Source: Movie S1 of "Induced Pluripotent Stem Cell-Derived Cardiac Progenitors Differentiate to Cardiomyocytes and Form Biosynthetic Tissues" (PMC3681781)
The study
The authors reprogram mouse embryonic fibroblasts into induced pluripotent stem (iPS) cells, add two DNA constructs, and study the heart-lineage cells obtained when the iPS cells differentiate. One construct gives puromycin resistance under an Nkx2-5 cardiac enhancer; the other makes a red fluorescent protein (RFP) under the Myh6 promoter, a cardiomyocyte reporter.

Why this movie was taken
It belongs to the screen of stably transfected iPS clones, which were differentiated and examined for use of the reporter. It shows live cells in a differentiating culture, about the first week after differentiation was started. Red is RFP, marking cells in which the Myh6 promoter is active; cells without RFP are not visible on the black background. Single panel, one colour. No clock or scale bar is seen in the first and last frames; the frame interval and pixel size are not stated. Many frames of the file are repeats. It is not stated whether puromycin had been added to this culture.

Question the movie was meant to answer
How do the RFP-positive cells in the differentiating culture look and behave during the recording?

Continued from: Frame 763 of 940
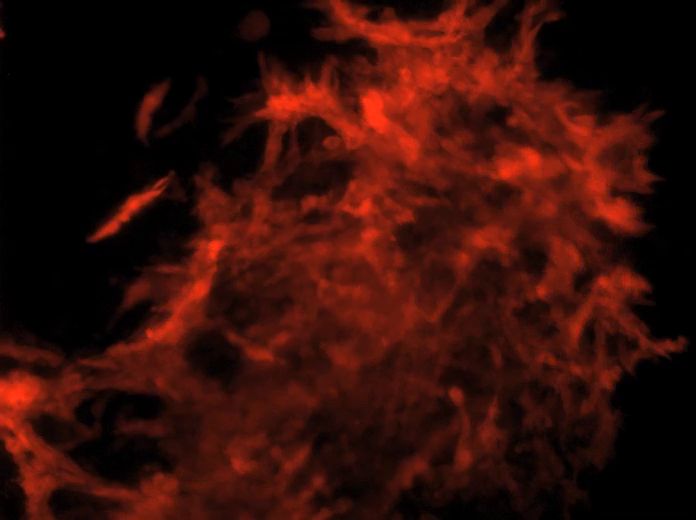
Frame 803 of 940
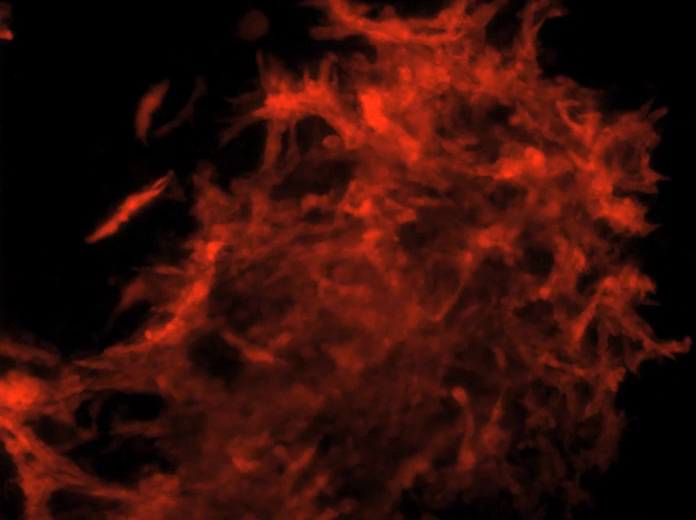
The mesh relaxes from the contraction at frame 763, fires once more and settles into rest, so its pacemaker is still holding its usual pace. The outer-flank cells are partly recoiled by 765 and at their resting outline from about 767 to 783. The pointed tips and marginal cluster lie furthest in at 785–787, are recoiling by 789 and rest from about 791 through 803. Contractions near 741, 762 and 786 are about 21 and 24 frames apart, which supports one dominant pacemaker.

The nearest detached spindle cell shortens after the mesh: it is only slightly shorter at 787, is shortest at 789 during the mesh's recoil, and is fully extended at 803. The RFP-positive body at the field edge moves steadily farther into view, along with a faint speck, and makes no jump with the beat at 785–787. It is therefore probably a loose cell or fragment drifting. Its smooth path also shows that the stage stays still during a beat, so the shift of the anchored cells toward the mesh is real.

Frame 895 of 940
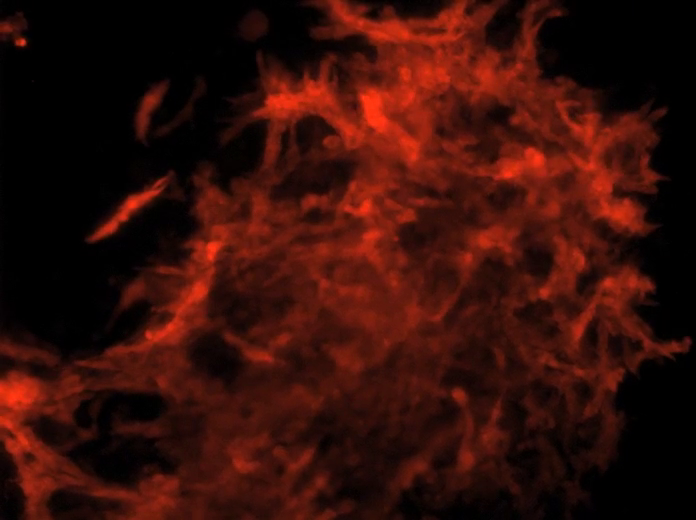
The mesh beats four times over these frames, near 810, 834, 855 and 876, about 21–24 frames apart, and recovers fully each time. In the last beat the outer-flank cells start to shorten at 873 with softening outlines, and the pointed tips and marginal cluster lie furthest in at 875–877. They are nearly back at 879 and rest from about 881 through 895 in almost the frame 803 arrangement. No beat is skipped. The size of the movement shows no decline, and return to the same outline suggests that calcium clearance and the margin's attachments remain intact.

The nearest detached spindle cell shortens by about 5% in each of these beats. At 877 its outer end is drawn in and its inner end displaced outward, and by 895 it has regained full length. Both ends converging again favours active shortening over a pull from the mesh.

The RFP-positive body at the field edge has moved well into view, at the same pace through contraction and rest. This one-way movement suits a loosely attached cell or fragment drifting; migration is less certain.

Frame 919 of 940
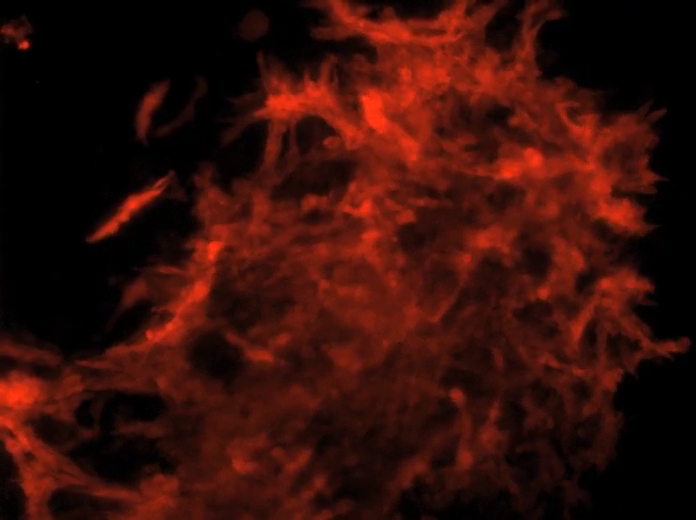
The mesh beats in full near the start of this interval and then rests. At frame 897 its outer-flank cells are pulled inward as far as in any beat so far, about 21 frames after the one near 876, so the pacemaker is on time and contraction has not weakened. By 899–901 the marginal cluster and the bright cells deeper in have mostly recoiled, still slightly inward with soft outlines, and from about 903 through 915 they keep a sharp resting arrangement. At 917–919 the flank has begun to move inward again and its outlines soften, just when another beat would be due, so the next contraction is starting.

The nearest detached spindle cell also beats: it is fully extended at 895, partly shortened at 897, shortest about 899 while the mesh recoils, and long again by 907. The RFP-positive body at the field edge moves slightly farther into view, in the same direction as a faint speck beside it. This continued one-way motion favours passive drift over crawling, and it does not follow the mesh's rhythm.

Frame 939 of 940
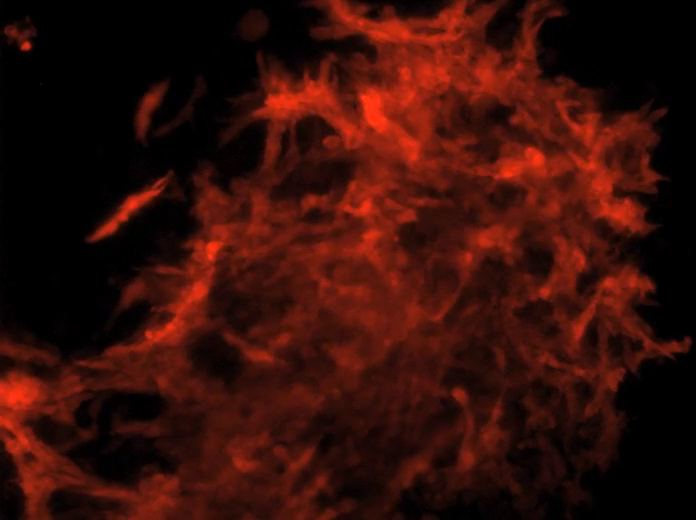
The mesh beats once more and returns to rest, so its pacemaker and contractile cells are still working as the recording ends. The shortening that was starting at frame 919 brings the marginal cluster, the branching cells below it and the bright cells deeper in furthest inward at 921. By 923–925 they have largely recoiled, and from 929 to 939 they hold a crisp resting outline. This beat follows the one near 897 by about 24 frames, the usual interval.

RFP level and margin attachments look unchanged, so these Myh6-active cells behave as a repeatedly contracting, probably electrically coupled network. The nearest detached spindle cell shortens again, is still short at 923 with the mesh almost relaxed, and regains its full length by 939. Its delayed shortening has now accompanied every beat followed, so it most likely contracts itself, paced by the mesh through cells or contacts that carry no label. The RFP-positive body at the field edge and its faint speck move on together, further supporting passive drift.

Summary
IPS-derived cells that had switched on Myh6 form an anchored mesh that contracts spontaneously and rhythmically from beginning to end. There are 42 beats, the first near frame 8 and the last near 921, spaced 18–28 frames apart and about 22 on average. No beat is skipped. Each draws the outer flank inward by about 1% of the field width (frames 211, 651, 741, 897), then the cells recoil to almost the same outline (499, 939). Shortening and recoil each take only a few frames; most of the cycle is rest. This fits calcium-triggered sarcomere shortening followed by calcium removal, though calcium was not imaged.

The size of the beat does not decline, and resting shape and RFP show no meaningful trend, as expected of a stable reporter of promoter activity. One dominant pacemaker remains likely but was not located. The body drifting in late moves smoothly and does not jump with the beat, so the stage is still and the movement of the anchored cells is real.

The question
RFP-positive cells are elongated and branched, joined in a mesh with a few separate spindle cells, and the mesh beats rhythmically. The movie answers this clearly: compare frames 211, 651, 741 and 897 (contracted) with 499 and 939 (resting), and follow one cycle from 741 to 763.

The answer is partial at the level of single cells. Within the mesh, shared movement does not separate active shortening from passive pulling. The nearest spindle cell probably does beat by itself. Rate in real time is unknown. Without a view of RFP-negative cells, the movie cannot show that the reporter marks all, or only, beating cells.

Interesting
1. All detached RFP-positive bodies that lie in place shift slightly toward the mesh at every beat, so unlabelled cells or matrix probably link them to it. The nearest spindle cell also shortens by roughly 2–6% in all 42 beats. It is often shortest while the flank is already recoiling (461, 653, 743, 789), with its inner end then displaced outward, away from the mesh. Both ends converging after the pull has ended favours its own contraction on a delayed trigger. Moderate to high confidence in shortening, moderate in active beating. In models, fibroblasts can carry excitation between separated myocytes with a delay (PMC10891142). Test: calcium imaging with brightfield, then cutting any bridge by laser.

2. The mesh does not contract all at once. At onset the outer and lower cells move toward the lower arm while the arm moves toward them (207, 411). At the peak nearly everything converges on the dense upper part. During recoil the arm and the margin facing the spindle cells relax last (439). This could be excitation spreading toward the arm, or regions of different stiffness. Moderate confidence in the sequence, low in its cause. Test: optical mapping with traction-force measurement, and a gap-junction blocker to see whether regions fall out of step.

3. Beat spacing varies by about a tenth, lengthens briefly after frame 483 (about 27 frames twice), and averages slightly longer in the second half (about 23 against 21 frames). This could reflect fluctuating immature pacemaking, competing sites or a change in culture conditions such as cooling; repeated frames add a frame or two of error to each interval. Moderate confidence in the variation, low in its cause. Test: timestamped optical mapping at controlled temperature, with HCN-channel block or ryanodine.

